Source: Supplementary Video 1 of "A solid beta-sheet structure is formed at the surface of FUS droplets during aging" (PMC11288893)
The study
The authors use NMR and Raman spectroscopy, electron microscopy and micropipette aspiration to follow how droplets of the RNA-binding protein FUS change over days to months in vitro. They work with the purified N-terminal domain (residues 1-267), which phase separates into droplets when diluted into buffer. There are no cells in the sample.

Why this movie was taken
It is a physical test of aged droplets. Droplets were formed at 100 µM protein in buffer without agarose (30 mM HEPES, 200 mM KCl, pH 7.3) and kept at room temperature for about 1 month. No RNA was added here; a companion movie shows droplets with RNA. A glass micropipette with a 5 µm tip, coated with BSA inside and outside to limit clogging and sticking, applies suction (pressure difference given as 820 Pa). Single bright-field view, with no fluorescent marker; the pipette enters from below. Scale bar 20 µm. The frame interval is not stated and no clock is printed.

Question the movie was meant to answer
How does an aged FUS droplet respond to suction, and what does this say about its material state and whether it is the same throughout?

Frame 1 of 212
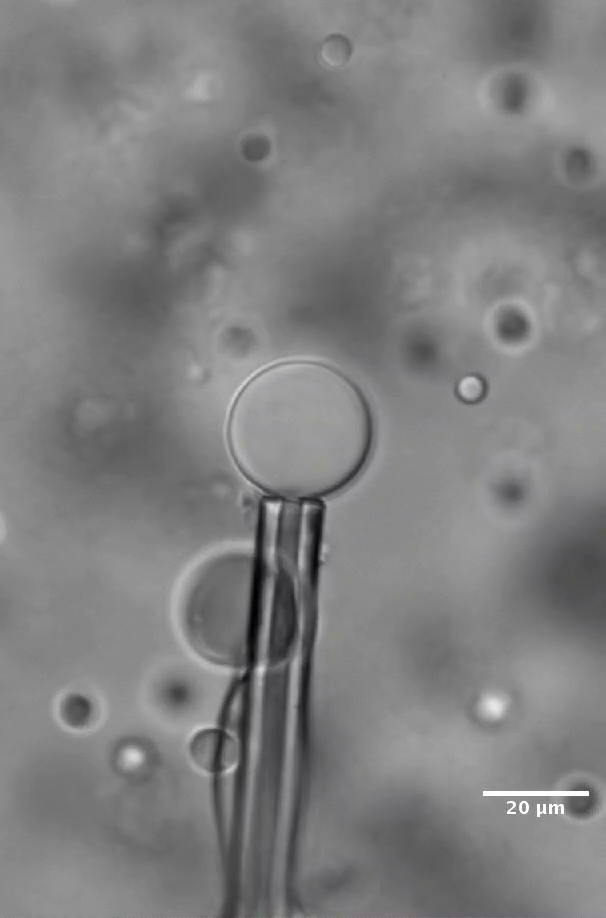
The droplet is a condensate of the purified FUS N-terminal domain, a disordered chain made of a tyrosine-rich, prion-like segment followed by an arginine/glycine-rich stretch. Many weak, short-lived contacts, largely involving tyrosines and arginines, hold such chains in a dense phase in equilibrium with dilute protein. In fresh FUS condensates these contacts keep exchanging, so the droplet flows and interfacial tension rounds it. In other work, ageing brings longer-lived contacts and β-sheet-rich fibrils, which turn liquid into gel or solid.

Suction tests which state this month-old droplet is in. A simple liquid should keep flowing into the pipette once the pressure exceeds the resistance of its surface tension, whereas an elastic gel should bulge in and stop. A stiff skin over a fluid core could resist, then buckle or break.

The droplet, about 27 µm across, now sits on the roughly 5 µm mouth, still round, with no clear tongue of protein drawn into the bore. Its interior looks uniform, but roundness may simply be preserved from its liquid youth, and bright field could miss a thin shell. Neighbouring droplets are also round and separate. Whether full suction is already acting cannot be told from this frame.

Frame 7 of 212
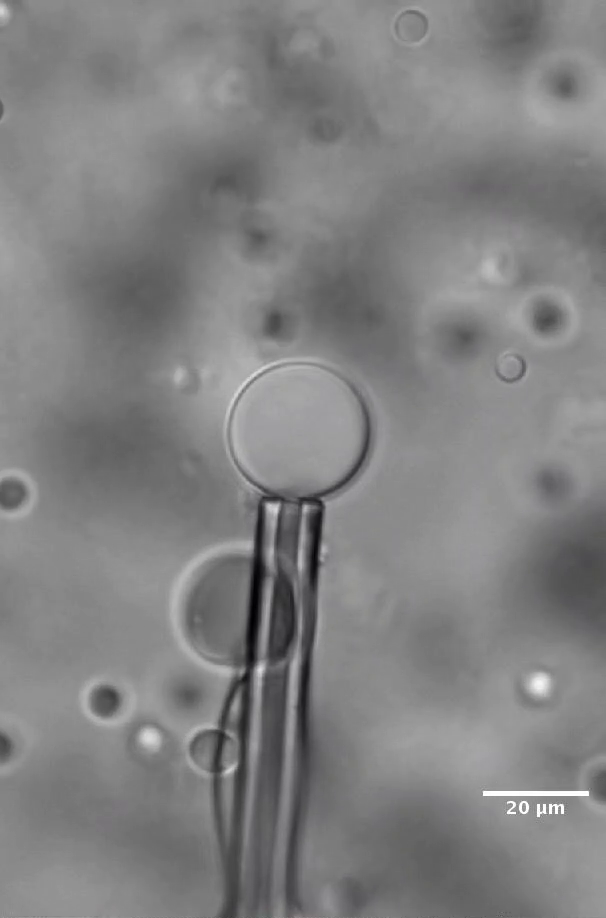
The aged FUS droplet does not yield at the pipette mouth: no tongue of protein enters the bore, and the outline and interior stay smooth. It does become about 0.2 µm smaller while staying round. Nearby free droplets drift past in roughly one direction, at different rates, while this one stays put. Suction probably holds it, but two droplets against the pipette shaft also stay in place, so some sticking to glass despite the BSA is possible.

If the full 820 Pa were already acting, a simple liquid of this size could resist entry into a 5 µm bore only with a surface tension above about 1 mN/m. Values reported for condensates are roughly a tenth of this or less, including about 0.09 mN/m for this same FUS fragment (PMC10663989). The lack of entry would then favour an elastic network or a stiff skin. Without knowing the pressure or elapsed time, though, low suction or very slow viscous flow remains possible.

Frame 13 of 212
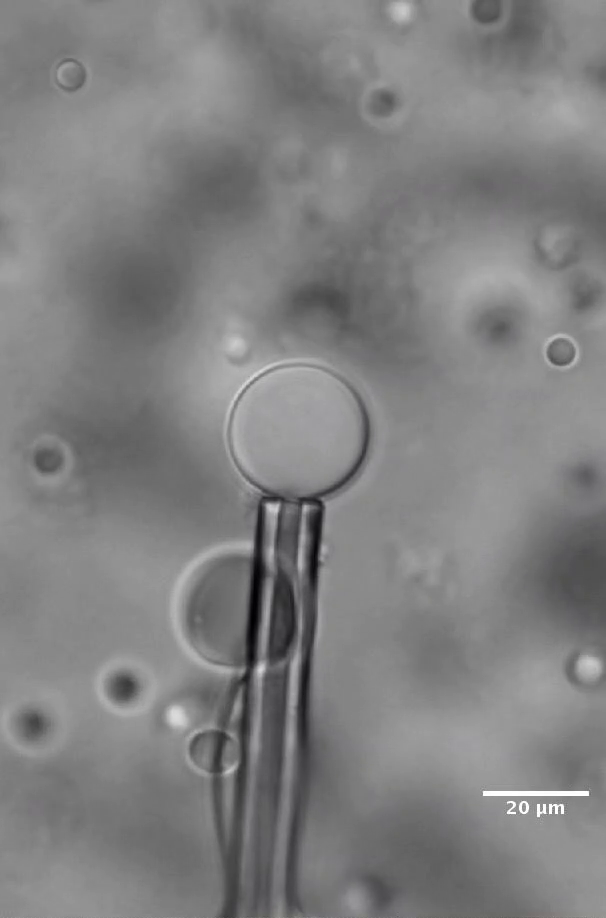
The aged FUS droplet still does not yield at the pipette mouth, as no protein tongue can be made out in the bore and the interior stays even. It nevertheless keeps shrinking by another 0.2 µm or so, evenly enough to remain round. A stiff surface that could not give up area would wrinkle, so at this stage the surface either shrinks with its contents or loses material itself. Slow entry into the pipette, loss of solvent or dissolution into the buffer could each cause such shrinkage.

Real time is passing, because a small free droplet nearby drifts roughly 10 µm while the held one stays put. The free droplets share a sideways and slightly upward drift at different rates, and do not converge on the mouth. This looks like bulk flow in the chamber rather than inflow to the pipette, as expected if the FUS droplet seals the opening, though weak suction would look much the same.

Resistance by a gel network or stiff skin therefore remains possible, but this interval cannot separate them from a very viscous liquid.

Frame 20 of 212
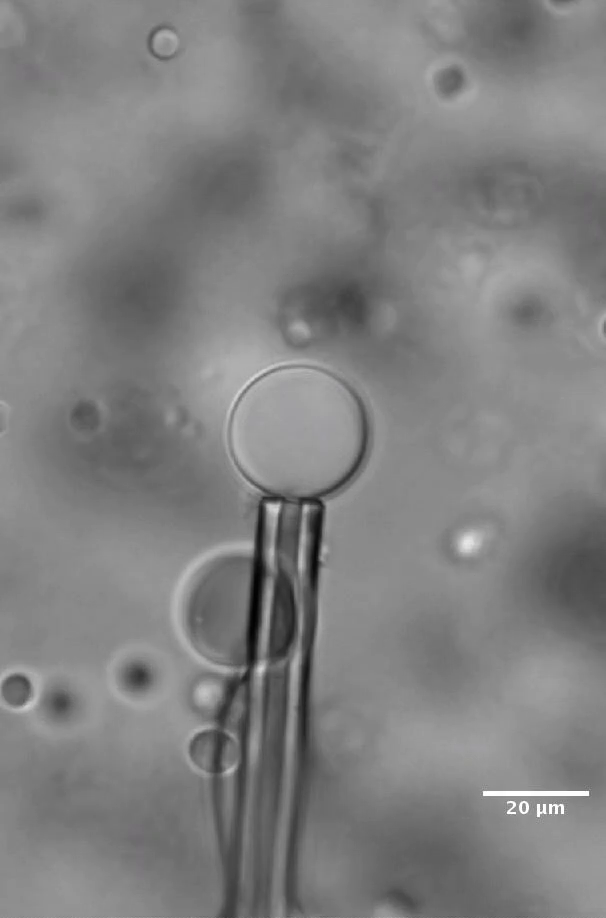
The aged FUS droplet continues to shrink slowly as a sphere, losing about 0.3 µm of diameter while its interior stays even. The larger droplet stuck to the pipette shaft, which is not on the mouth, also loses about 0.3 µm and stays round. A change shared by a droplet without suction points to partial dissolution or solvent loss in both, so the shrinkage cannot simply be read as protein creeping into the pipette.

The bore gives a second check. A loss of 0.3 µm from the diameter is roughly 400 µm³, enough to fill about 20 µm of a 5 µm bore, yet no advancing protein front is seen. In the companion movie with RNA, a liquid FUS droplet sends a sharp-edged front down the same kind of bore, so a front between protein and buffer should be visible here, unless the bore was filled before the movie began.

Meanwhile one free droplet drifts nearly 20 µm without veering toward the mouth, so outside flow continues. The test still cannot separate a gel, a stiff skin and a highly viscous liquid.

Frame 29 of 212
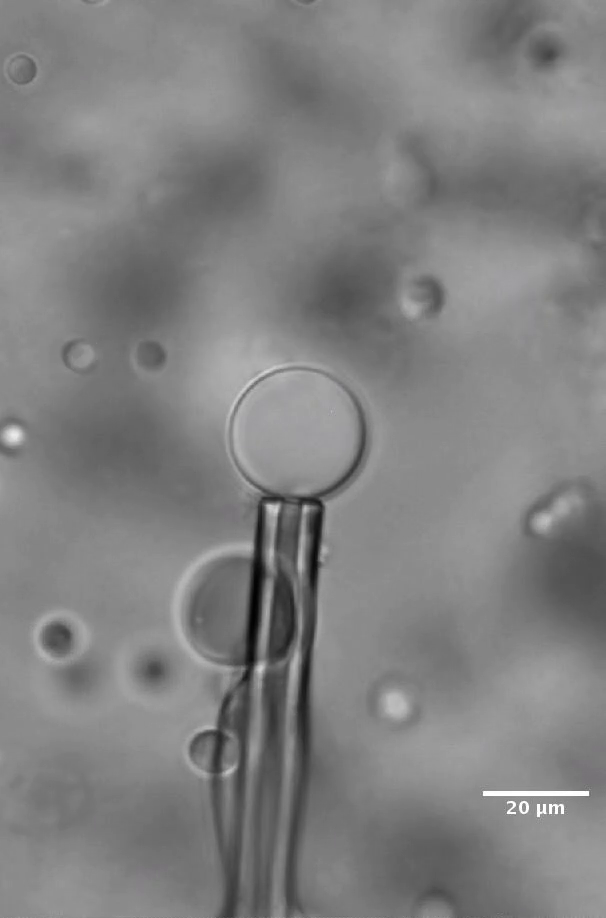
The aged FUS droplet keeps losing volume while staying round, with its diameter down by about another half micrometre. Simple seating on the rim or elastic flattening would not reduce height and width together. The larger droplet stuck to the shaft also shrinks, by nearly 0.4 µm, although the smaller one further down keeps its size. Partial dissolution or solvent loss therefore probably accounts for part of the change, with droplets differing in how far they give up protein.

The loss is about 5% of the held droplet's volume, enough for roughly 25 µm of bore if it all entered as dense protein. No front is visible there, so entry into the pipette is not demonstrated.

A small, faint pale patch now begins to form in the droplet directly above the mouth, where suction stress should be greatest. This is the first sign that the protein responds to the pipette locally rather than only shrinking. The outline is still smooth, so it does not yet reveal whether a stiffer surface encloses a more fluid interior.

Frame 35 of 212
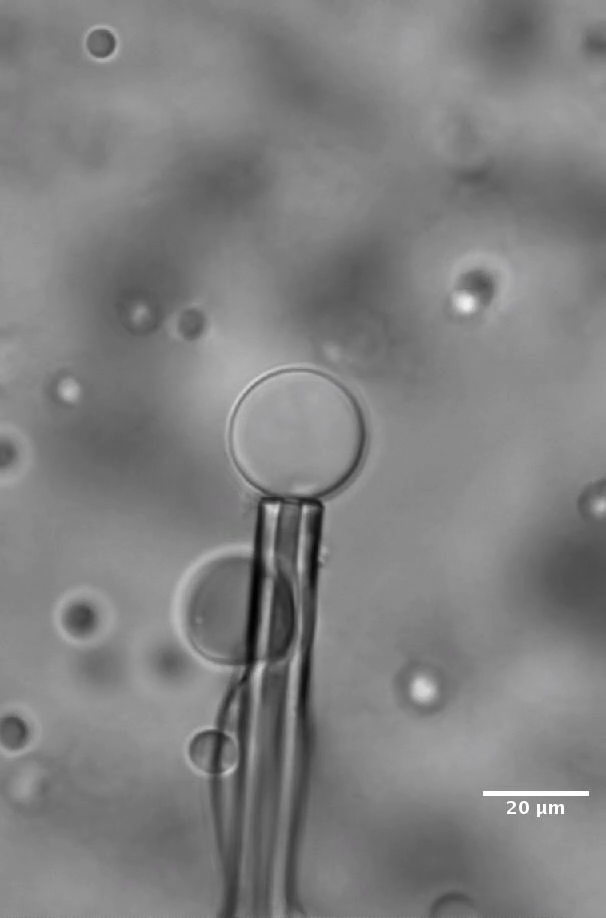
The aged FUS droplet responds more clearly at the pipette mouth, as the pale patch just above it brightens and broadens while the droplet goes on shrinking by about 0.2 µm in diameter. Height and width fall together, so this is loss of volume rather than flattening. The larger shaft-bound droplet has also been shrinking since the start of the movie, so some of the loss may be dissolution shared by both. No protein front can be made out in the bore.

A faint unevenness may also appear higher in the previously smooth interior. If a stiffer surface encloses a more fluid core, draining the core would leave that surface too large for its contents, and it would dimple or wrinkle, whereas a simple liquid's surface would shrink smoothly. The patch could be the first such fold. However, blurred free material is drifting past beside the droplet's top and could contribute optically to the unevenness there. The outline remains round, so a skin is not yet demonstrated.

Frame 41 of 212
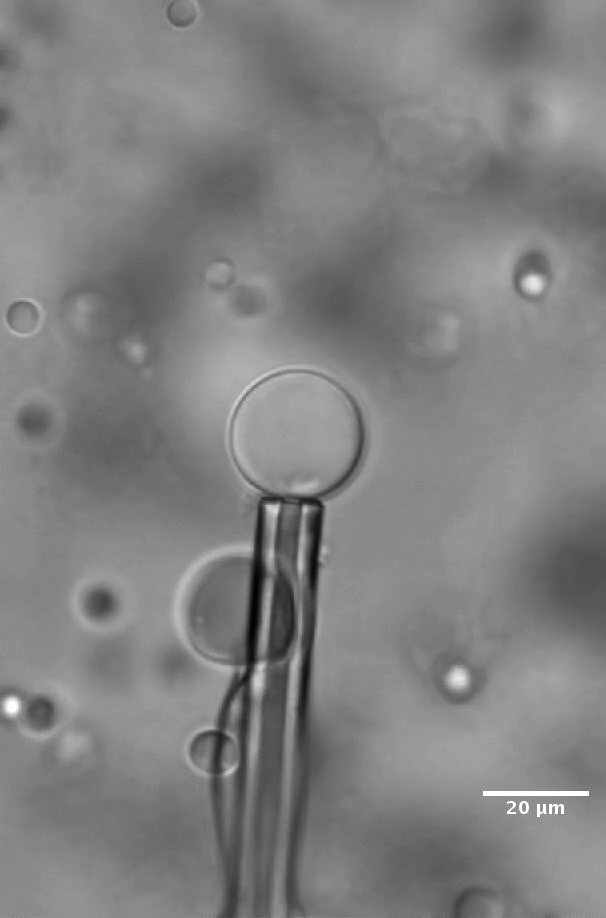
The aged FUS droplet is changing most clearly next to the pipette mouth, where the pale patch persists and becomes larger and more structured. The free material that was beside the droplet's top has now drifted well clear, so it cannot explain this patch, although it may have caused some of the fainter unevenness I noted higher up.

Suction stress should be greatest here. The patch could be a surface layer puckering as it is drawn toward the bore, or a buffer-rich pocket opening in the protein. Either would be unexpected for a uniform liquid flowing smoothly into the pipette, so it modestly favours a droplet that is partly solid or not the same throughout.

The diameter falls by about another 0.3 µm, and that of the larger shaft-bound droplet by about 0.2 µm. The shrinkage is thus partly shared, but the patch is not: the shaft-bound droplet develops nothing like it. No protein front shows in the bore, and the free outline remains smooth, so a continuous skin is still unproven.

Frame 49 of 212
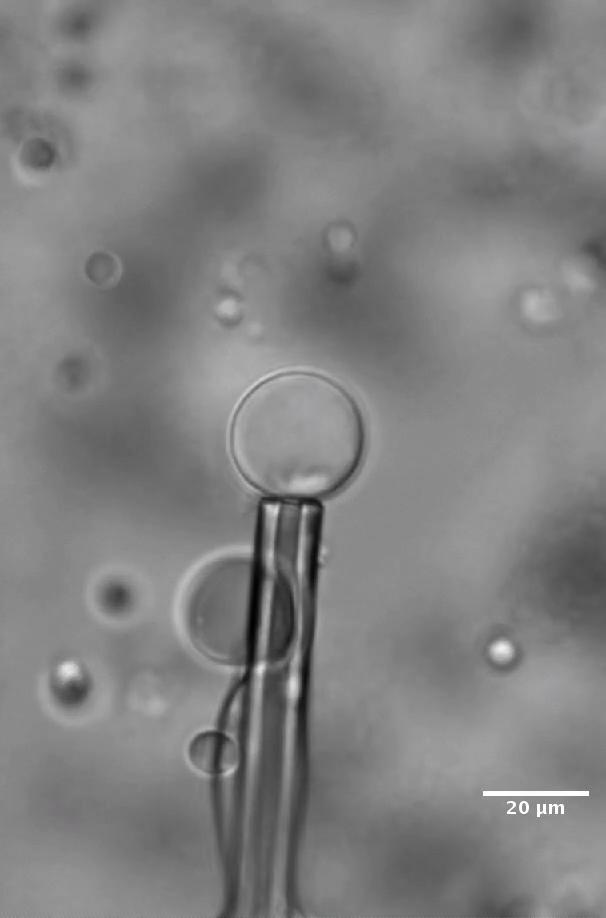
The deformation of the aged FUS droplet is still concentrated at the pipette mouth. The pale patch there grows steadily brighter, broader and more ragged, while the protein above stays almost featureless. Because it stays put while free material drifts on, it belongs to the droplet or its contact with the rim. In a uniform liquid, fresh protein would flow in and erase such structure. Its persistence suggests slow relaxation, as in a puckering gel-like layer or a network pulled apart into buffer-filled gaps; bright field cannot tell these apart.

The diameter falls by only about 0.2 µm, so any volume loss remains slow. A bright feature level with the shaft about 35 µm below the mouth is not protein in the bore, because during the interval it moves sideways across the whole pipette, from one wall to the other. It is a free droplet passing in front of or behind the glass, and the bore itself shows no front. The free surface shows no wrinkles, so a complete stiff shell is not yet supported.

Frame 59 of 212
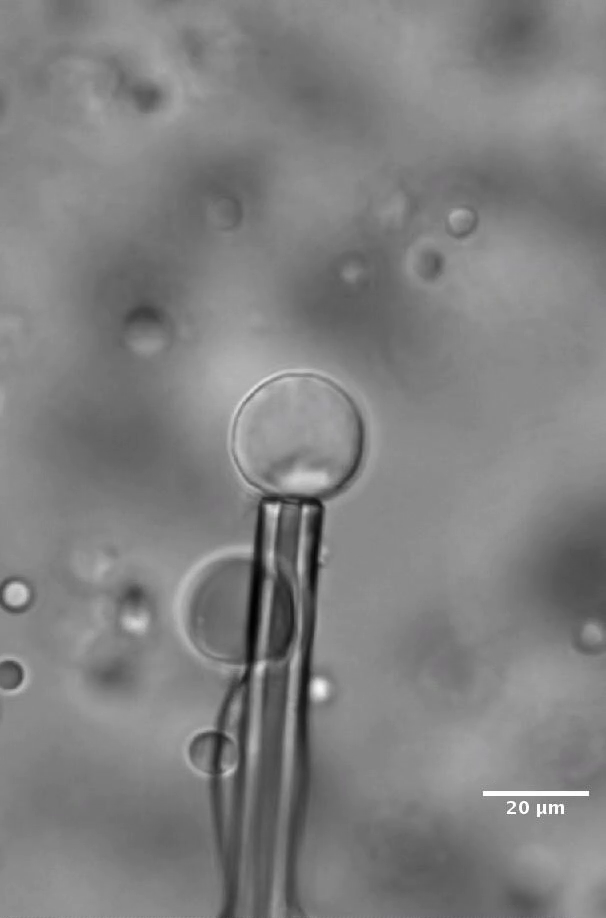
The aged FUS droplet goes on deforming, and its outline begins to flatten on one flank low beside the mouth, while the rest stays nearly round. The disturbed region above the mouth gains contrast and now has a dark, ragged upper edge reaching several micrometres into the droplet, while faint streaks and mottling appear in the previously even protein above. The top sinks by about 0.3 µm, but the overall width, which had been falling since the start, hardly changes now.

That combination suggests that the surface is ceasing to shrink with its contents. Persistent, spreading texture fits a slowly relaxing layer that creases as the interior loses volume, although strain or buffer-filled gaps within a gel could look similar. The upper streaks are near the visibility limit, so I would call them possible first wrinkles, not proof of a shell.

The free droplet that crossed the pipette emerges beside it and comes almost to rest against the shaft. The bore still shows no protein front.

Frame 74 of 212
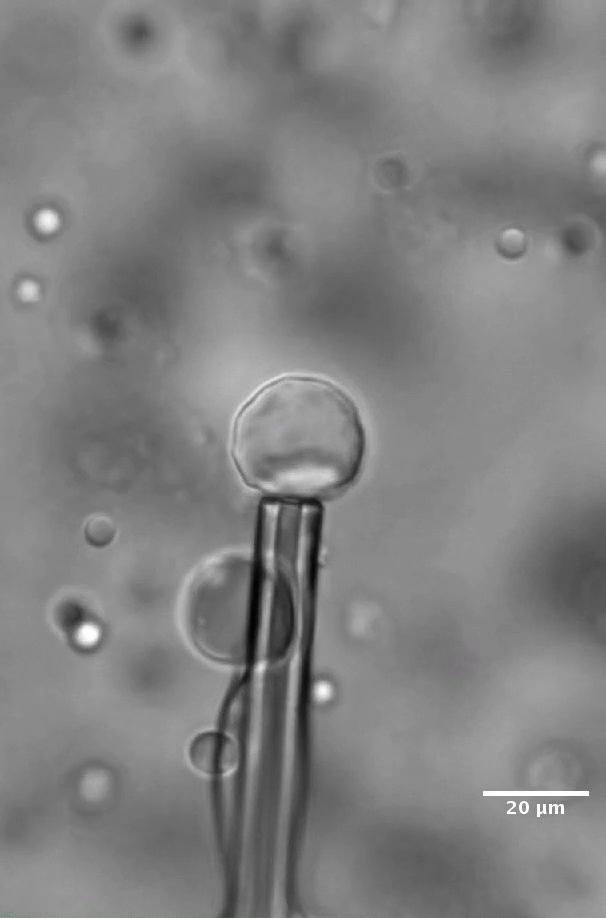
The aged FUS droplet now starts to buckle over its free surface, not just near the mouth. Its outline develops shallow flats and blunt corners, clearest along the upper flank and low on the same side, where the first flattening deepens. The top sinks by about half a micrometre with little change in width. Interfacial tension would quickly erase such corners on a simple liquid. Their persistence means the surface resists compression, as expected if a solid-like skin keeps its area while the softer material inside loses volume.

The stronger mottling and the broader dark band above the mouth are probably folds of that skin seen in projection, so the upper streaks I called only possible wrinkles gain support. A gel losing solvent throughout could also crumple, and no protein front is visible in the bore to prove a fluid core. The larger droplet on the shaft also keeps shrinking, yet it stays round and smooth-edged; the bright patch over it is drifting material. Shrinkage alone does not crumple that droplet, so the buckling of the held one is probably tied to suction.

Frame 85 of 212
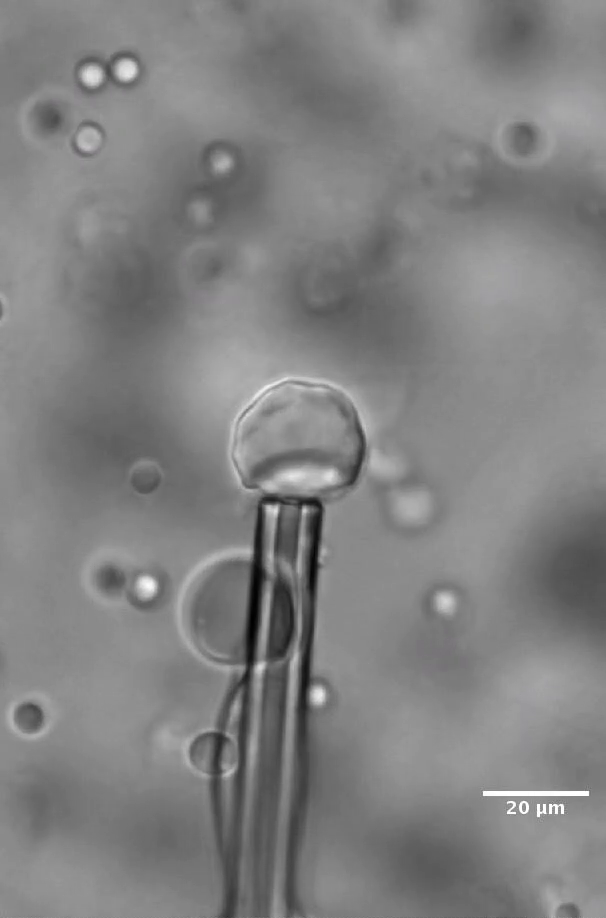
The aged FUS droplet keeps buckling as it slowly loses volume. Its top sinks by roughly another half micrometre without measurable narrowing, and the shallow flats on its upper flanks become a distinctly faceted dome with corners low on both sides. The facets stay in place and sharpen, so tension is not smoothing them out. This is what a surface that bends more easily than it shrinks would do as softer contents leave.

The diffuse dark band above the mouth has tightened into a continuous arc across most of the droplet. It is probably the ridge of a broad inward fold: emptying elastic shells commonly relieve compression by inverting one region, here perhaps near the suction. The arc could instead bound a buffer-filled pocket, and the bore still shows no protein front.

The shaft-bound droplet stays round, and the bright patch over it has moved off, confirming that it was drifting material. The change is gradual, with no sudden rupture or collapse, so any skin is folding rather than visibly breaking.

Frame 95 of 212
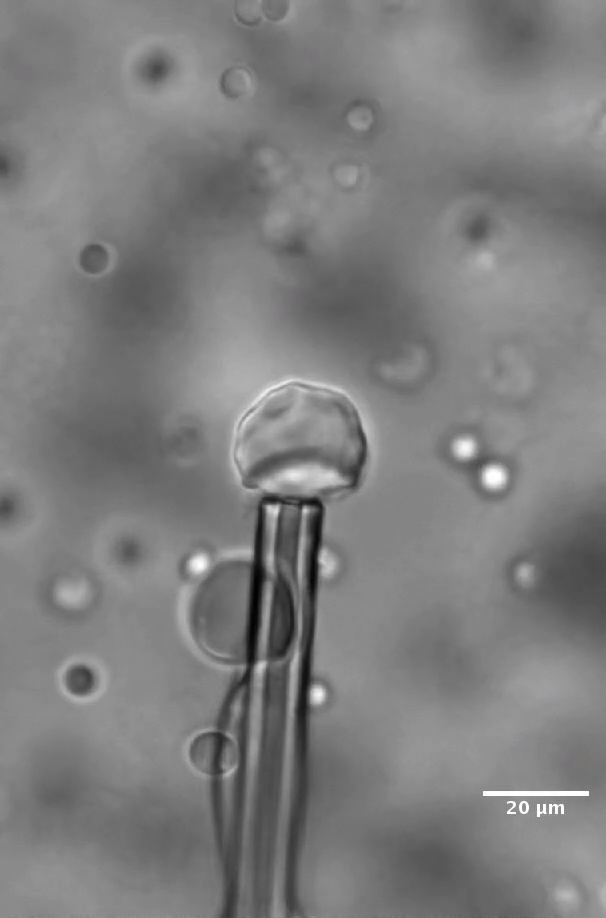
The aged FUS droplet keeps crumpling slowly, deepening the folds it already has rather than forming new ones. The flats on its upper flank straighten, the small dent near the top and the dark patch beneath it become clearer, and the corners beside the mouth grow sharper, all at the same sites. That suggests strain is concentrating along established creases, which bend more easily once formed. A liquid surface would have no such memory.

The top and one flank move in by at most about half a micrometre, so any further volume loss is small. The arc above the mouth keeps its position and gains definition, which fits a stable inward fold, though a buffer-filled pocket remains possible.

The shaft-bound droplet stays round and smooth. With no visible protein in the bore and no tear, a skin around a draining, softer interior remains the best reading, but solvent being squeezed from a gel is not excluded.

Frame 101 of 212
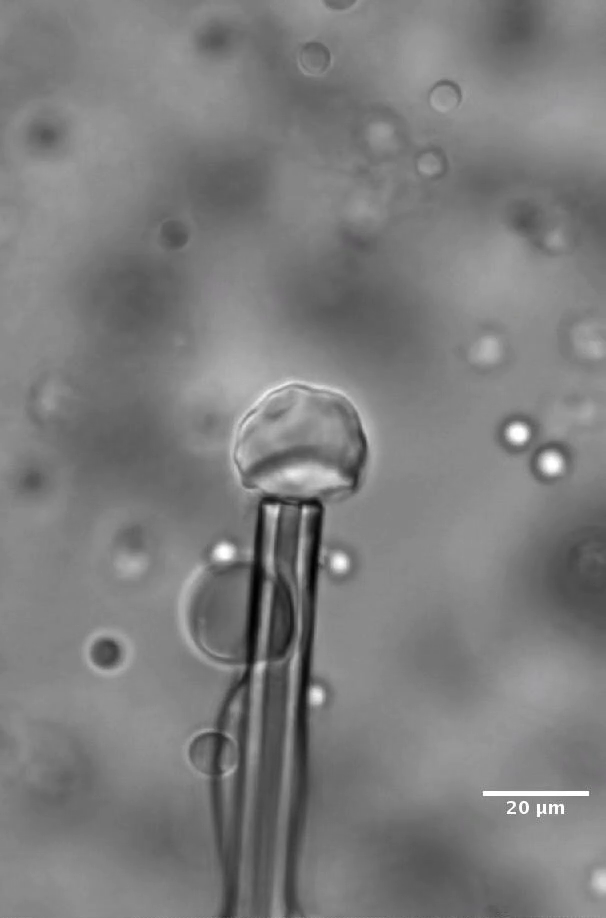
The aged FUS droplet keeps its crumpled shape while it goes on sinking slowly. Its top falls by about 0.3 µm and its width does not change, while the dent near the top, the facets, the corners beside the mouth and the arc above it all stay in place. The small scallops along the upper flank are perhaps slightly crisper. Free droplets drift 10-16 µm over the same interval, so real time is passing without any rounding of the creases.

This persistence suggests that the surface bears load like a solid and relaxes slowly, if at all, while suction continues. The sinking per frame is no slower than in the previous intervals, so the folded surface has not yet begun to hold up the droplet against further loss of volume. The movie has not shown a pressure release, so elastic folds cannot be told from permanent ones. A skin over a softer core remains the best reading, but a gel that is losing solvent is still possible.

